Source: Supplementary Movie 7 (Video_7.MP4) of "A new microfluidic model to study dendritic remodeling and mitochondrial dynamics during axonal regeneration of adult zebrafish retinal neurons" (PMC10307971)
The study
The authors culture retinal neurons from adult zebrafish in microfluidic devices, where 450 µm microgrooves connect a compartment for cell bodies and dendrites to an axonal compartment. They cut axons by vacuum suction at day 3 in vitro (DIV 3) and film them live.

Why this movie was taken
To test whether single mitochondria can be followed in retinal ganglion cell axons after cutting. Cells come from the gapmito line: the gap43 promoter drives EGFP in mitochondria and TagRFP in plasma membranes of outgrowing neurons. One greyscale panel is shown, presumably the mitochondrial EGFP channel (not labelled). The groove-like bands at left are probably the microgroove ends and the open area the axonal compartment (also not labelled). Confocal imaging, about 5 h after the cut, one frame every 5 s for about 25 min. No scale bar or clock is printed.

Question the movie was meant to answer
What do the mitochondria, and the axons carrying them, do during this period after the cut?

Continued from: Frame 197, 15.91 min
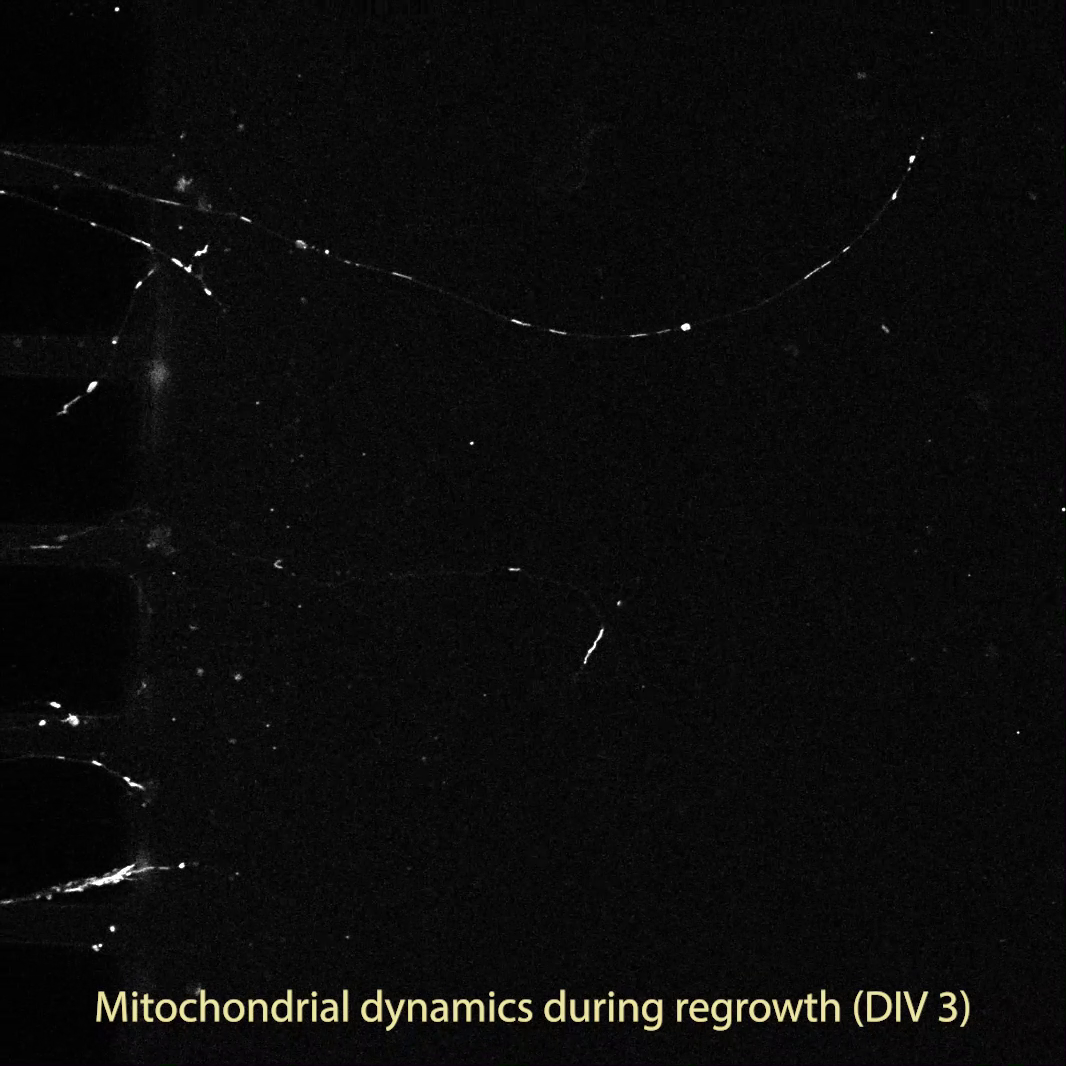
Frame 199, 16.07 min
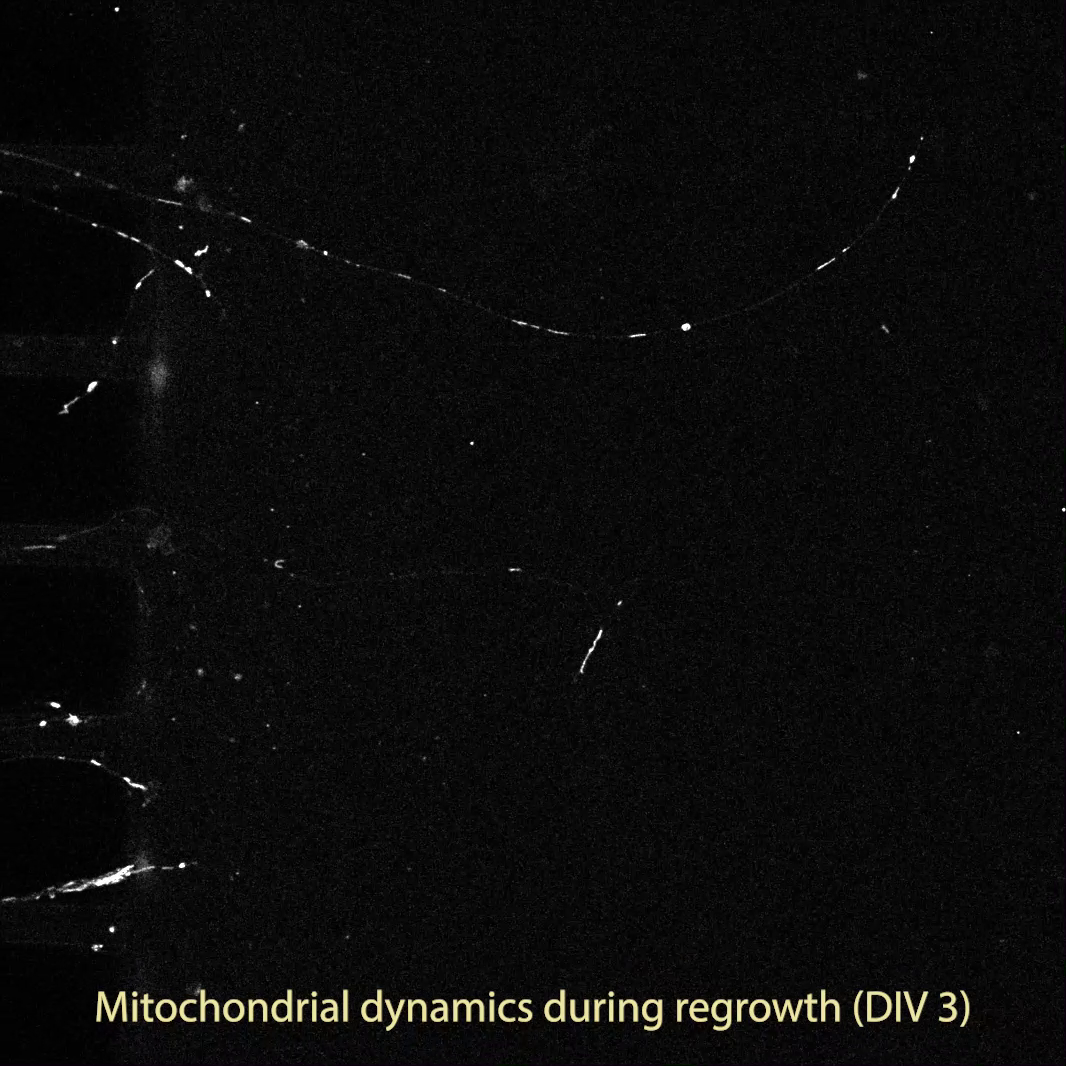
The second axon is filling its turned process a little farther. The packed mitochondrial chain there stretches or slides outward in both steps, its far end moving into a stretch where faint signal already lay, while its near end barely shifts. Kinesin pulling on the leading part is likely, and over these few seconds the mitochondria occupy a process that is already there. The hooked mitochondrion and the central rod stay put, while a rod in the groove keeps sliding homeward, probably on dynein. The dot near the bend makes no further approach, so the fork remains unproven.

In the long axon, mitochondrial signal spreads outward from a mid-shaft rod and becomes two thin pieces, either one rod dividing or two separating. Farther out, another rod closes on a stationary one, while the tip mitochondria hold.

In the bent axon, a shaft rod shifts homeward and the side-process mitochondrion separates from the corner group, so contact there was temporary.

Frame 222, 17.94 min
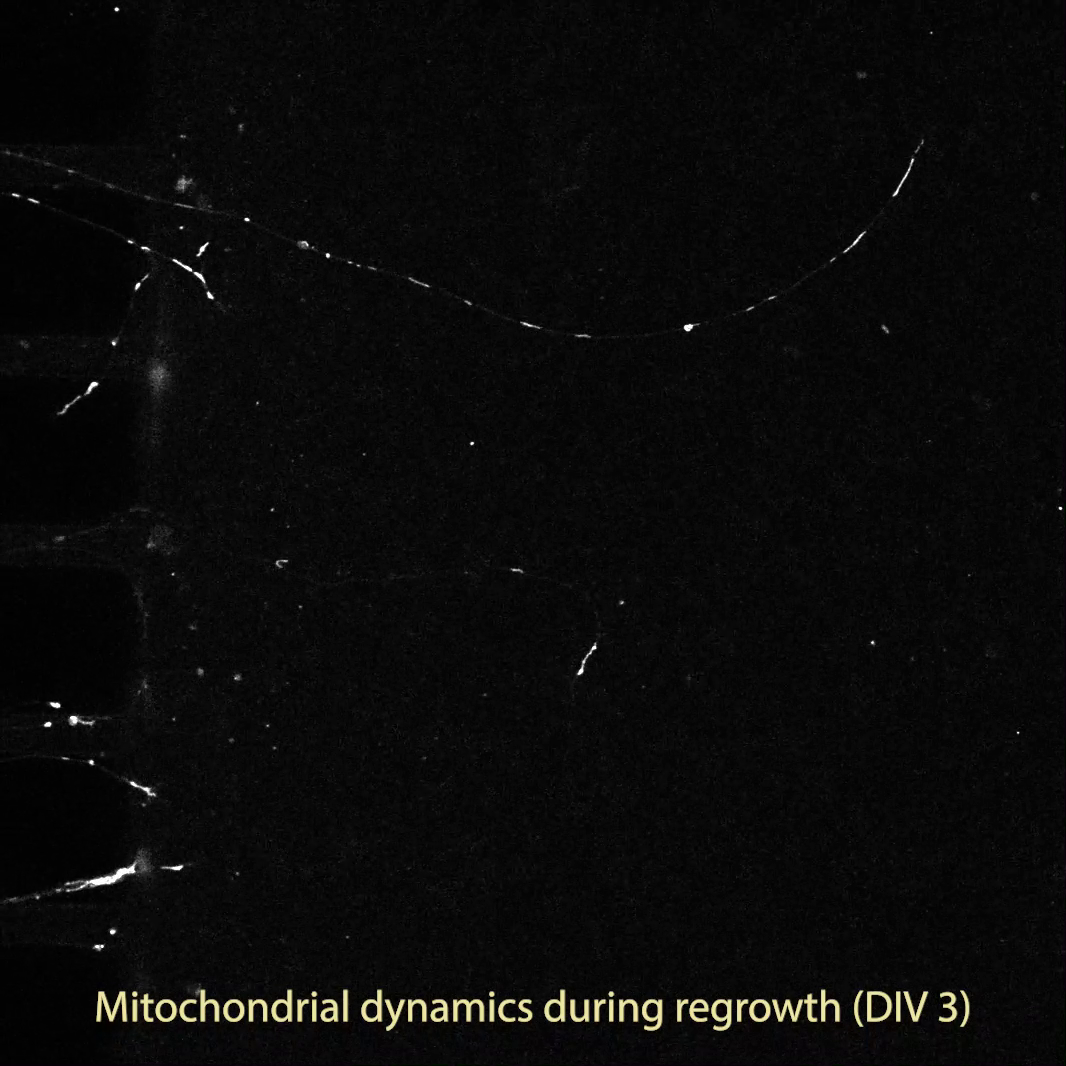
Outbound transport is now concentrating mitochondria at the bent axon's corner and in one of its limbs. A rod leaves the groove at about 16.4 min and reaches the first branch point by about 17 min, then joins the corner group by about 17.6 min, while another bright mitochondrion that enters behind it lingers in the groove. Separate bodies at the corner form an elongated chain reaching into the limb. Kinesin delivery followed by crowding is likely; contact or fusion would look alike. Mitochondria in the limb advance only slightly.

In the second axon, the hooked mitochondrion opens, refolds, opens and refolds without leaving. It is probably anchored at one end, with motors or shaft movement bending the other. The rod in its groove drifts homeward out of view. In the turned process, the chain shortens toward its unmoved far end, so its earlier advance has paused.

In the long axon, a rod runs outward from about 16.2 min, passes the bright docked body and reaches the distal shaft by about 17.8 min, so docking there does not block the track. At its tip, two bodies become one elongated signal. The clearest forward movement is in the short axon beside the bundle, whose mitochondrial front pushes farther into the chamber, consistent with growth.

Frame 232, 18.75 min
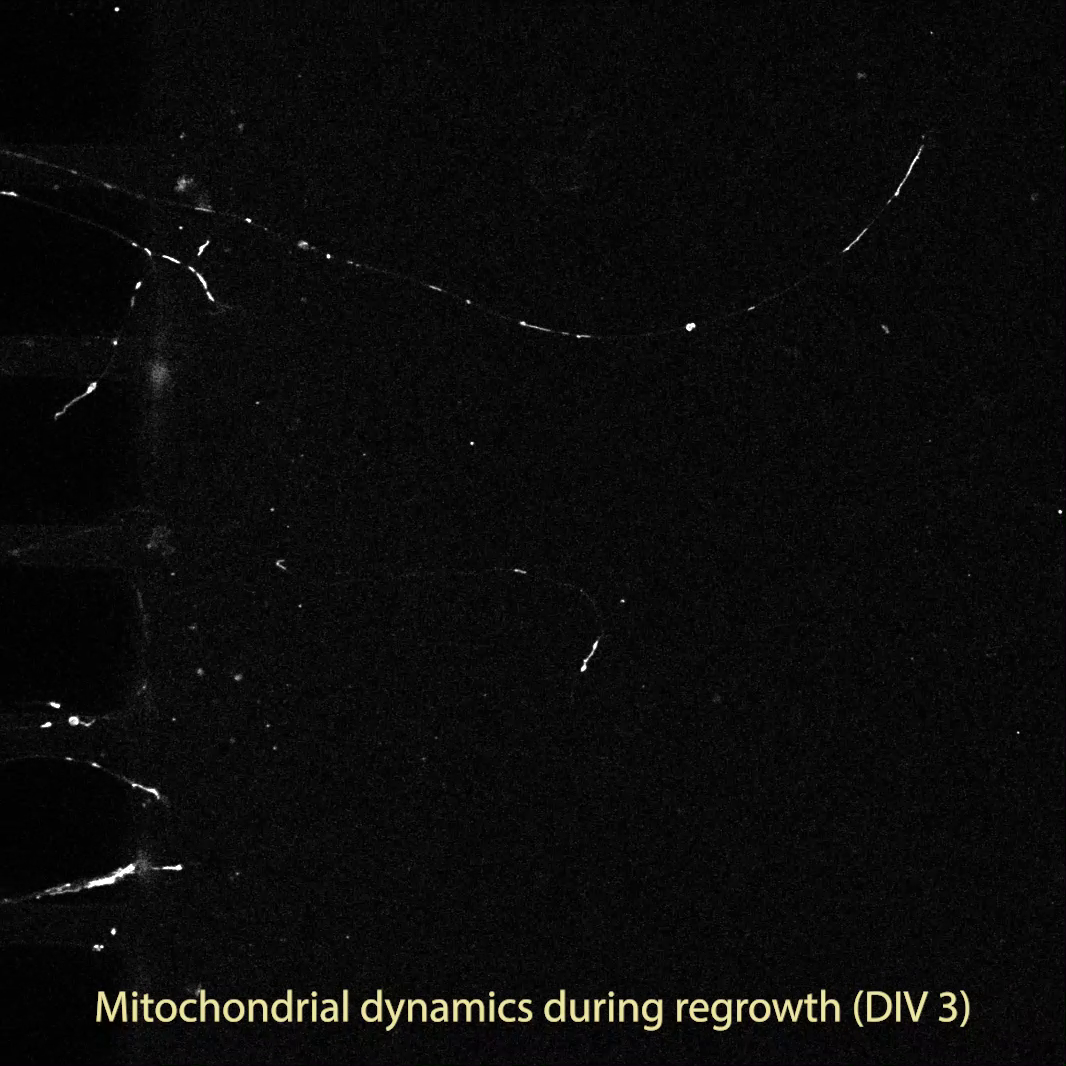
The bent axon now disperses the mitochondria that had crowded at its corner. The elongated chain there resolves into separate short rods with gaps, while the limb's far end stays filled. This makes touching organelles more likely than lasting fusion, although division could also have split the chain. In the limb to the neighbouring groove, a second short piece appears just past the mitochondrion near the branch point, probably an outbound organelle leaving that crowd, and the distal cluster draws out into a body with a long, thin tail.

At the long axon's end, mitochondria stretch or slide into thin, almost continuous signal, and the axon itself does not clearly lengthen. Rods farther back change places between persistent dots.

The second axon is quieter: its hooked mitochondrion opens slightly but stays in place, supporting anchorage, and the distal chain creeps back slightly. In the short axon next to the dense bundle, a forked mitochondrial group straightens and edges outward, through either filling or slight growth.

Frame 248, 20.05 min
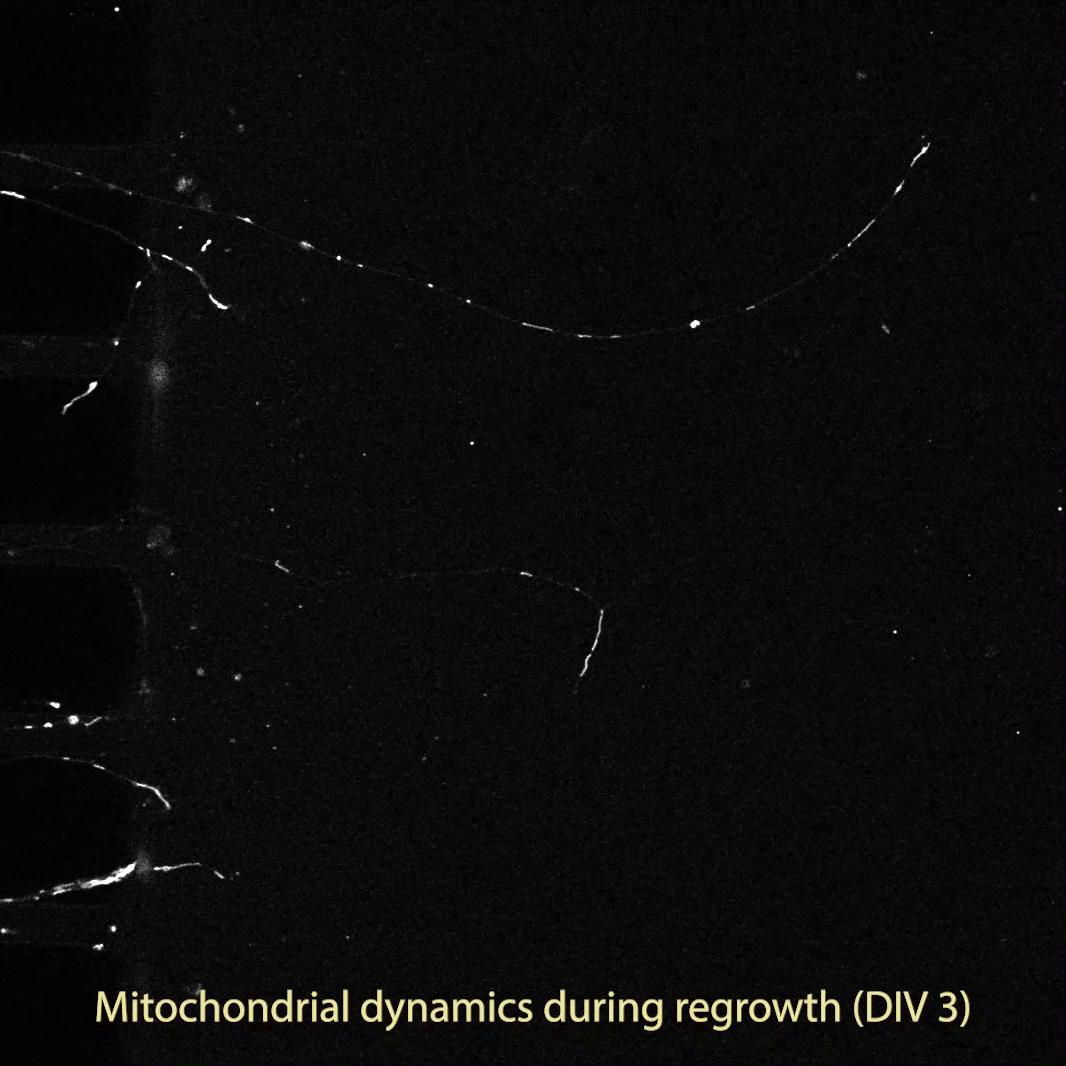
Mitochondria now load the axon endings while others return toward the cell body. In the bent axon, a rod leaves the corner group and runs back through the groove, speeding up after about 19.2 min until it reaches a bright mitochondrion there, probably on dynein. The mitochondria left in the limb shift outward, and the leading one bends into a stretch that already held faint signal, so organelles follow a process that has formed ahead of them. In the bundle's process, mitochondria spread outward along a thin filament. The short axon beside it again moves forward, as in earlier intervals, so growth there is now likely.

In the second axon, a small outbound mitochondrion reaches the turned process at about 19.3 min, and the distal chain draws out thin, back to the bend as well as slightly outward. The once isolated dot slides in along its own arm and joins the chain at about 19.4 min, confirming a fork whose branches share organelles. The hooked mitochondrion straightens without leaving, again fitting anchorage.

In the long axon, the near-continuous tip signal separates into a compact terminal body and trailing pieces, favouring contact over lasting fusion. A rod near the groove creeps outward to a docked dot. This axon's tip does not clearly advance.

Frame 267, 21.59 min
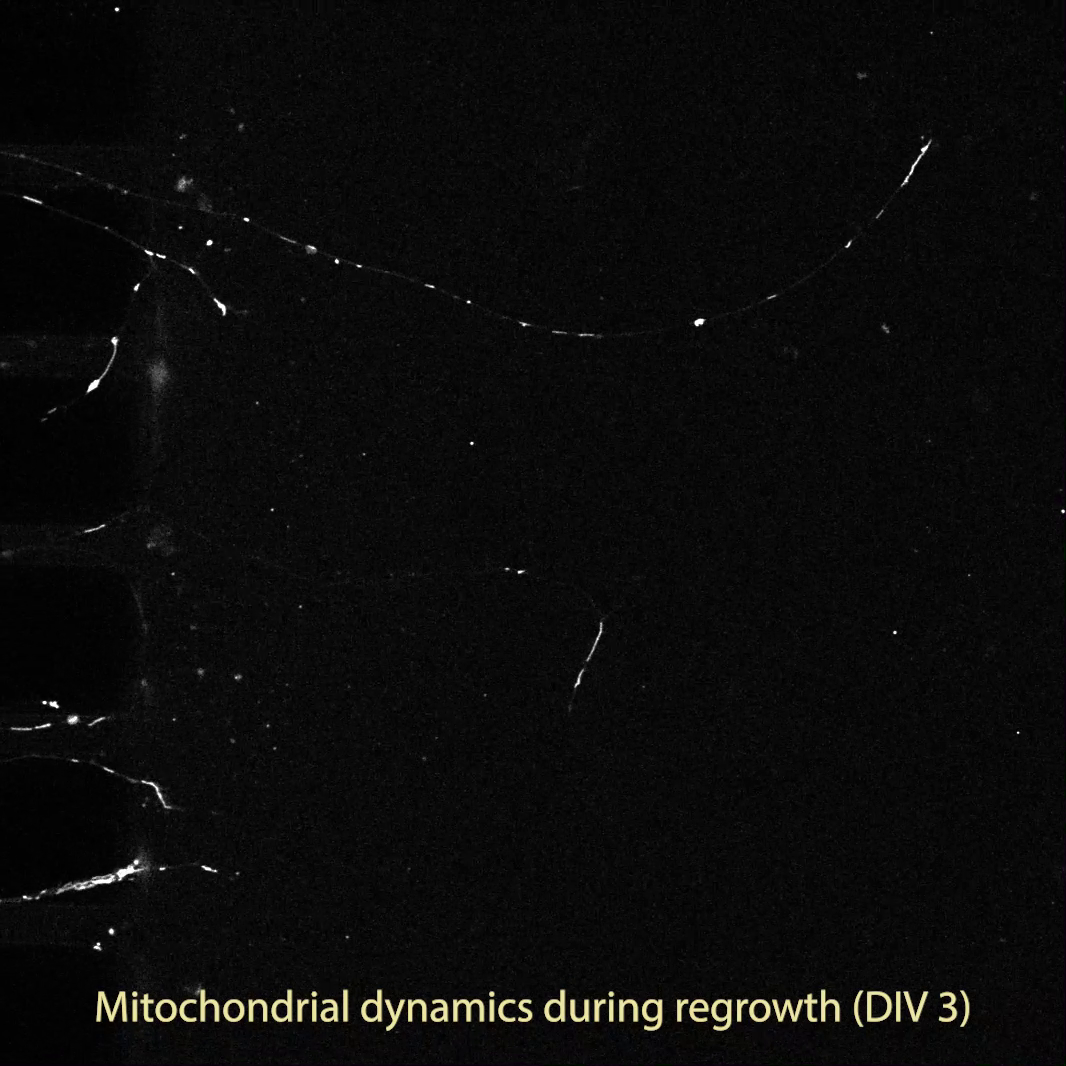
The second axon sends its hooked mitochondrion home, so the anchorage I inferred was temporary. It leaves after about 20.1 min, runs back at a fairly steady pace, rounds the groove mouth by 21.1 min and enters the groove, probably on dynein. Meanwhile, the distal chain shifts outward within the turned process until it nearly fills the faint stretch ahead, so this step is mostly filling, with slight growth possible.

The bent axon supplies its limb to the neighbouring groove. A mitochondrion leaves the bright group in the groove at about 20.0 min, runs to the branch point in half a minute and turns into this limb. It passes two persistent dots and comes to rest at the distal cluster by about 21.3 min, consistent with kinesin delivery into a crowded site. Ahead of it, a fainter piece separates from that cluster and creeps farther along. In the bundle's process, the outlying mitochondria draw back.

In the long axon, a rod leaves one docked dot and travels outward to the next. Its tip signal becomes nearly continuous again without clear advance.

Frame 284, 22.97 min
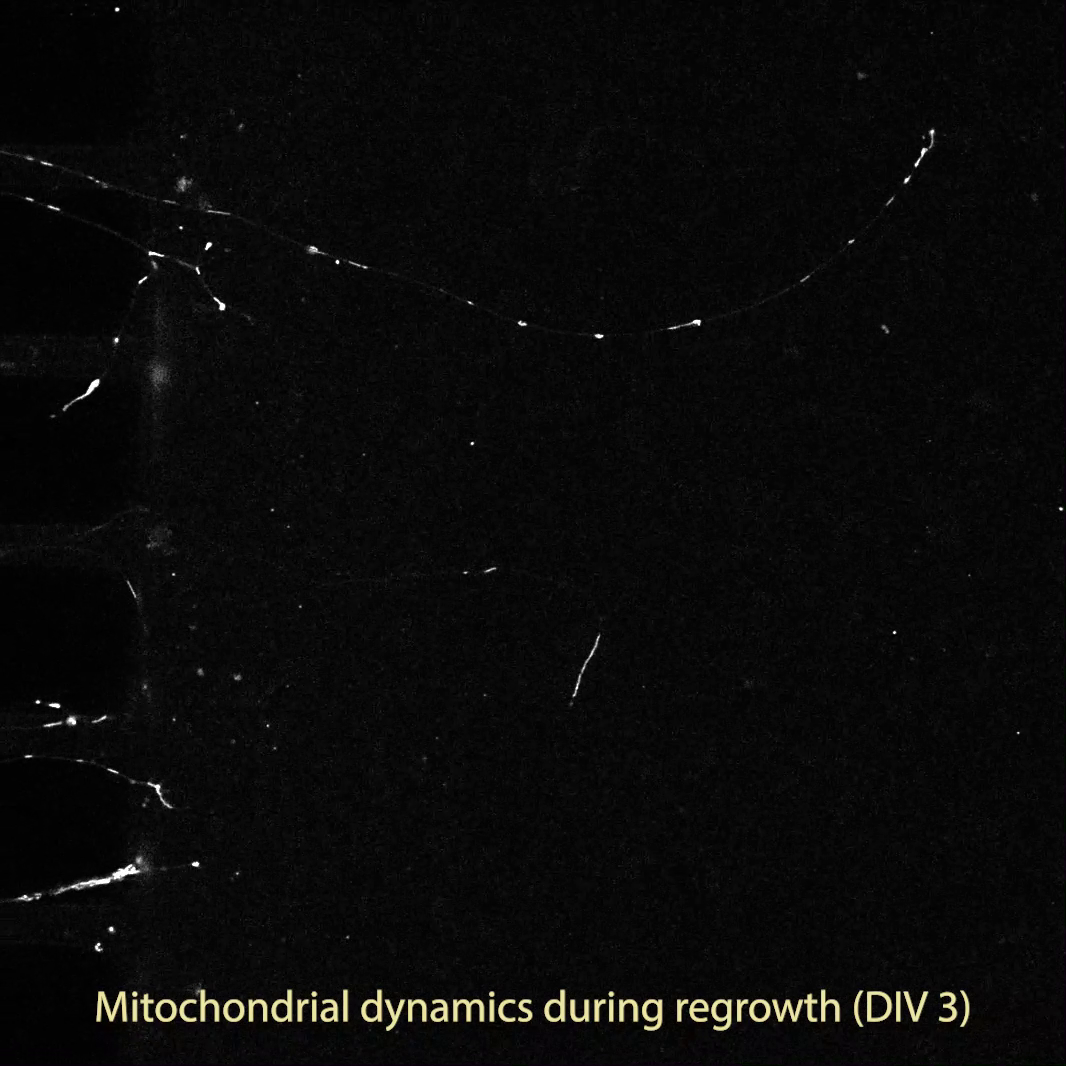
The bent axon passes mitochondria through its crowded distal cluster. The long mitochondrion I described as stopping there only paused: by 22.24 min its trailing part has left the space behind the cluster and a rod lies on the far side, while the dot it passed stays docked. The signal ends no farther out, so kinesin is probably filling existing axon. At this axon's outer corner, the dot left in the earlier Y-shaped arm stretches toward the shaft, supporting a short side branch there.

The second axon's remaining shaft mitochondria creep homeward, and its distal chain pulls away from the bend without reaching farther, so the turned process is not extending now. Along the chamber wall, an elongated mitochondrion appears by about 22.4 min and heads for its groove, probably on dynein.

In the long axon, a persistent dot near the groove disappears at about 22.8 min and a thin rod lies just homeward, consistent with undocking. Farther out, a rod joins the docked body. Tip signal breaks into beads and edges into a small hook, through filling or slight growth.

